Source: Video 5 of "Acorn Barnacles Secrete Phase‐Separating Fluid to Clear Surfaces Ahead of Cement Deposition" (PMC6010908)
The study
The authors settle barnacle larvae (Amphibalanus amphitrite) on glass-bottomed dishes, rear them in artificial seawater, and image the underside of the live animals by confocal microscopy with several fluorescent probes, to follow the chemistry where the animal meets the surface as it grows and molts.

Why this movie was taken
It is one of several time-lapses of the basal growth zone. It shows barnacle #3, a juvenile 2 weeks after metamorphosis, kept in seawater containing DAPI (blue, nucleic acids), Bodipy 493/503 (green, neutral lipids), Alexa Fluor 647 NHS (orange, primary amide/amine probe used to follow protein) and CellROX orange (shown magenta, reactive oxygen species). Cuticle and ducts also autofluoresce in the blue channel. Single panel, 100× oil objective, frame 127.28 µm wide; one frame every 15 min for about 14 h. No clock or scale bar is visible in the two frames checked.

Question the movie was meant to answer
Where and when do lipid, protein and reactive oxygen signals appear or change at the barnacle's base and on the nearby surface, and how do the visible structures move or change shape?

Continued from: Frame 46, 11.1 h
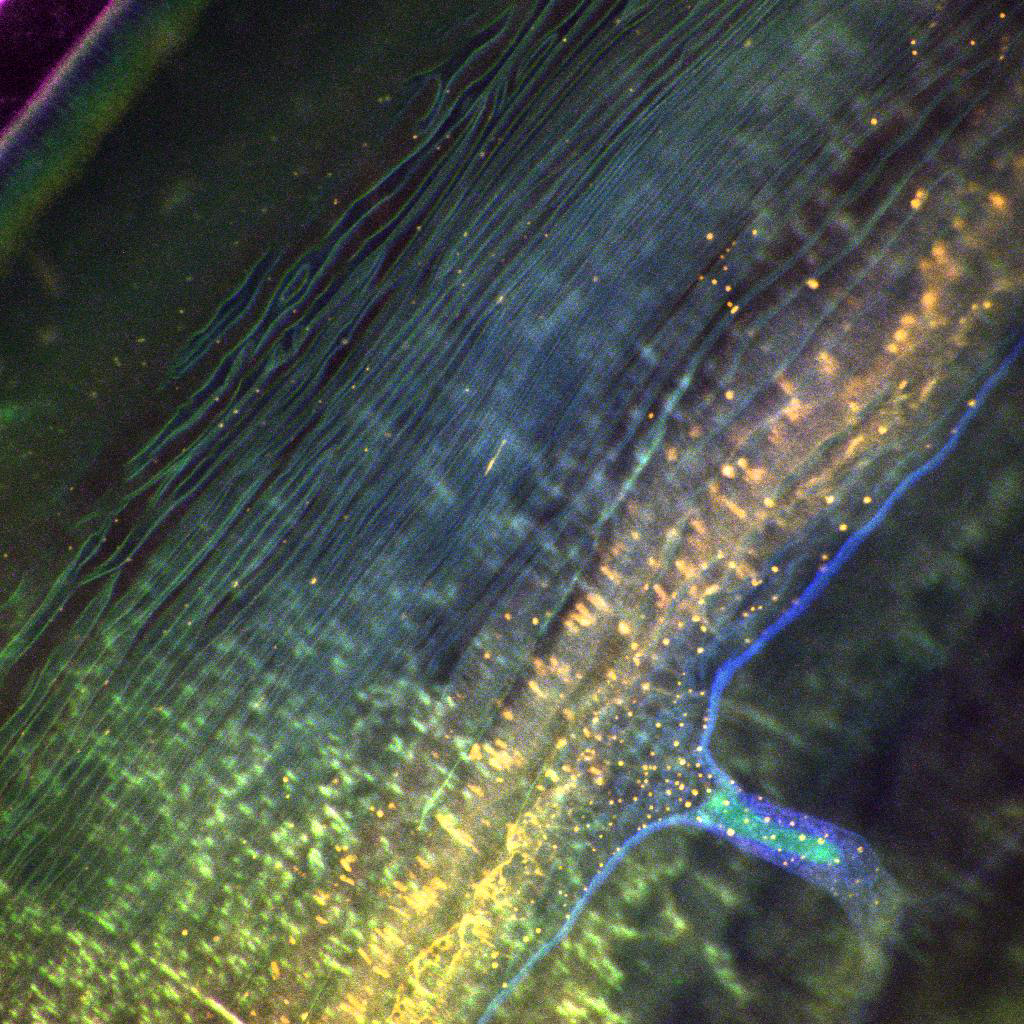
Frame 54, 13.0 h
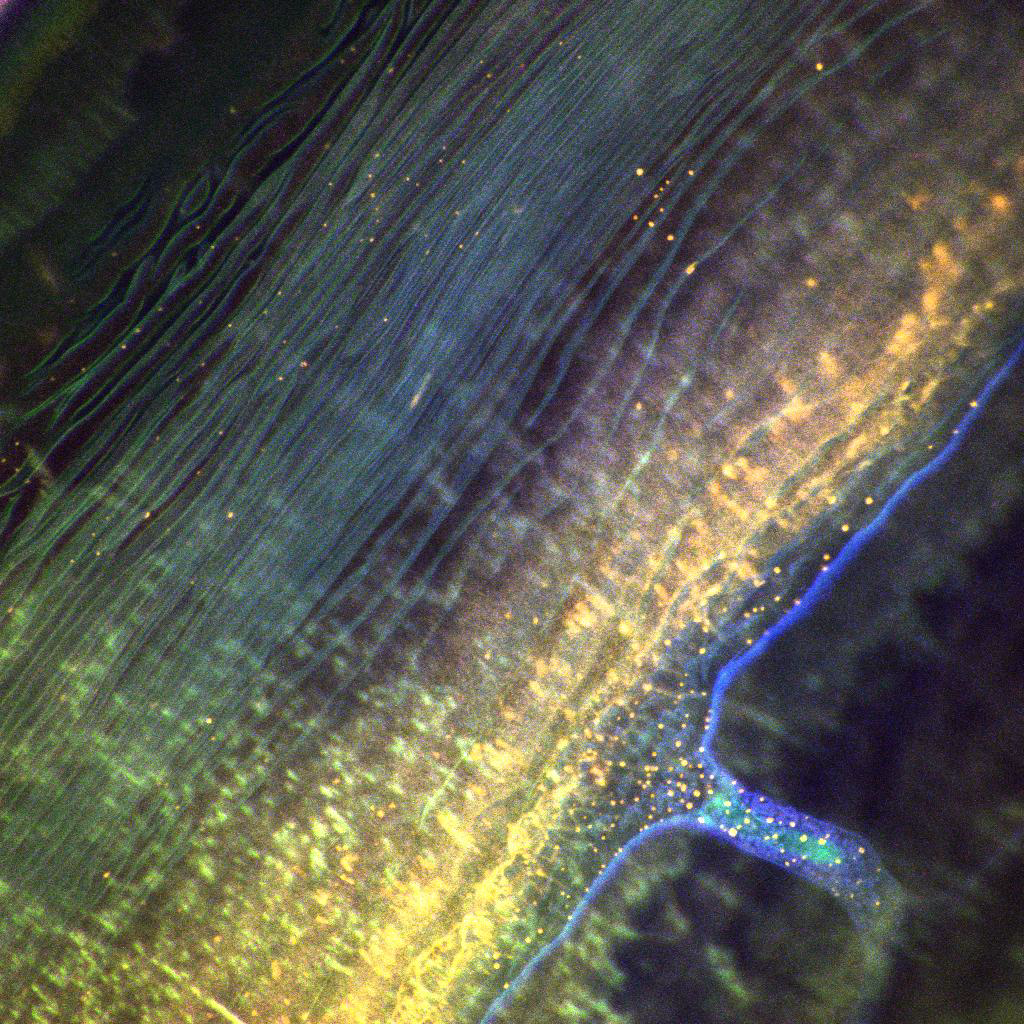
The barnacle is now paying out new basal cuticle from a stationary source line, and protein-positive material fills in behind it. The embedded rod and a droplet cluster both slide outward about 12 µm, while droplets in the protein row, the duct mouth and the DAPI-channel boundary stay fixed. Between them, crowded lines separate into distinct, wavy ridges from 11.8 h, so folds are probably released inside the sheet. This strengthens the paying-out idea.

A diffuse NHS-positive haze advances outward with the departing sheet, and the row merges further. Cement may be spreading under the newly laid cuticle, although thinner cover could also reveal protein already there. Droplets in the duct hold their number and place, so no fresh supply through it can be seen. Its Bodipy-positive core becomes patchier by 12 h and then partly recovers, which a small focus change could explain.

The margin moves about 10-11 µm, but the outermost loops move about 16 µm, so unfolding is still catching up with the rim. Short radial striations appear behind the margin near 12 h and then stay put and fade, perhaps new contacts with the glass.

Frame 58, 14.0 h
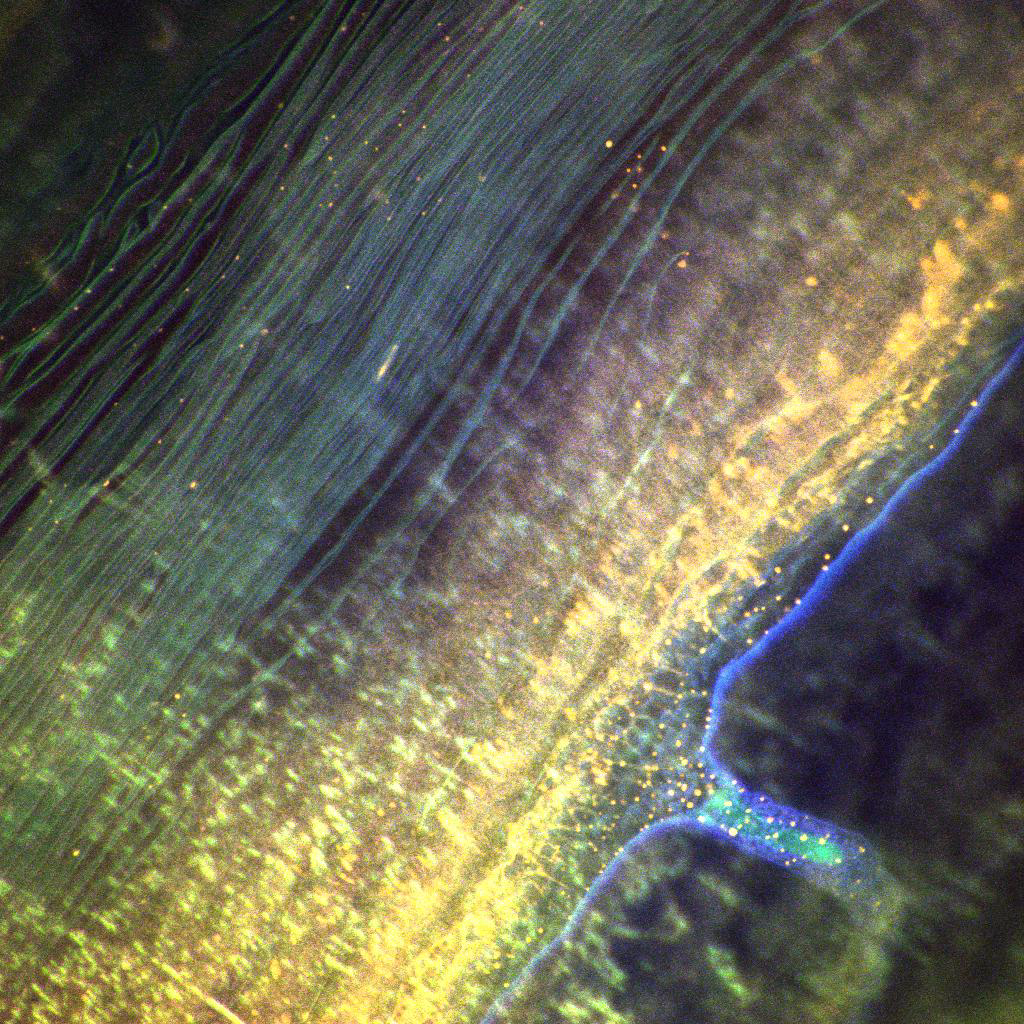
The barnacle keeps drawing its pleated basal sheet outward, but few new ridges now emerge from the source zone. The rod and droplet cluster move about 5 µm in 1 h, only slightly slower than before, and the outermost loops move about 8 µm, so unfolding toward the rim persists. The margin itself has left the field. The innermost lines separate, shorten and fade from their inner ends, while two NHS-positive droplets beside them barely move. Those droplets are probably held on a stationary layer, perhaps protein on the glass, as the sheet pulls away. The trailing folds may be flattening; they could also be leaving focus.

Behind them, the NHS haze and row remain fixed and keep brightening, consistent with settled cement, though curing cannot be read from these probes. At the duct mouth, the same droplets stay in place but stand out less against a brighter background, and a fine ring-like network becomes visible between them, which could be spreading material or a slight change of focus. The duct's Bodipy core is a little brighter, but so is the whole field, so lipid there has not clearly changed. Lipid and protein still coexist in the duct, without visible flow.

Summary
The barnacle enlarges its base in two zones: a rim that treats the surface and an inner zone where protein builds up. From about 2 to 3.9 h, lipid fills a band behind the margin and reaches the edge. The boundary of the material on the glass thins and moves away (3.4-3.9 h), behaving like a fluid interface, and fades by about 7 h, while particles on the glass shift and vanish in outward order up to 8.4 h. Large cuticular folds open and give way to fine pleats (5-7 h), as expected around a molt, though no shed cuticle is seen. An inner cuticle line catches up with the rim by about 9 h, as lipid- and ROS-rich material appears outside. That material then draws away across a dark gap, and the rim regains the layers it had at 0 h, so one cycle seems to close. Lipid-protein droplets appear in the inner zone by about 1.5 h, are mostly lost by 5.9 h, return by 6.6 h, and merge into a band from about 10 h. From 11 to 14 h the pleated sheet slides outward from this stationary row while protein haze fills in behind, probably cement under new cuticle.

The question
The movie answers this partly. It shows timing, places and movement well: lipid loads at the rim (3.2 h), protein gathers near the duct mouth (7.1 h) and spreads into a band (11.1-14.0 h), and the margin and pleats move outward past fixed streaks and a fixed duct. ROS signal marks the margin, weakening there after 3.4 h, and marks the outer interface until about 5.9 h; it returns outside the rim with the release at 8.6-8.8 h. Surface clearing comes before the main protein build-up at the same front. The ordered loss of particles argues against bleaching. Flow, chemical cause and bonding are not shown: discharge is inferred, dye access could change, and cuticle autofluorescence hides any nucleic acid. The duct is not shown to supply the protein. The rim leaves the field before 14 h.

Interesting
First, lipid fills the rim band from separate patches, and Bodipy-positive droplets later collect at the outer interface. This could be lipid separating from an unlabelled aqueous secretion; I am fairly sure of a fluid, because a second release behaves alike and a hydrophobic, oxidant-rich clearing fluid is described in this species [PMC11293433], but less sure of its composition. Faster imaging with tracer beads and Raman microscopy would test it.

Second, the pleated sheet moves almost as a unit, yet its outermost loops outrun the rim. Growth may use cuticle pre-made as folds, so expansion need not wait for synthesis at the edge. I am fairly sure of the unfolding, unsure of the source. Pulse-chase labelling of chitin, with depth stacks, would show where cuticle is made.

Third, the duct-mouth boundary strengthens in the DAPI channel only from about 8 h, after protein droplets are already in place. The duct may still be forming its cuticle, with the epithelium secreting the protein, but nucleic acid at the boundary and supply through the duct remain possible. I am unsure; dye-free controls, nuclease treatment and following labelled protein from cement glands through another molt would help.

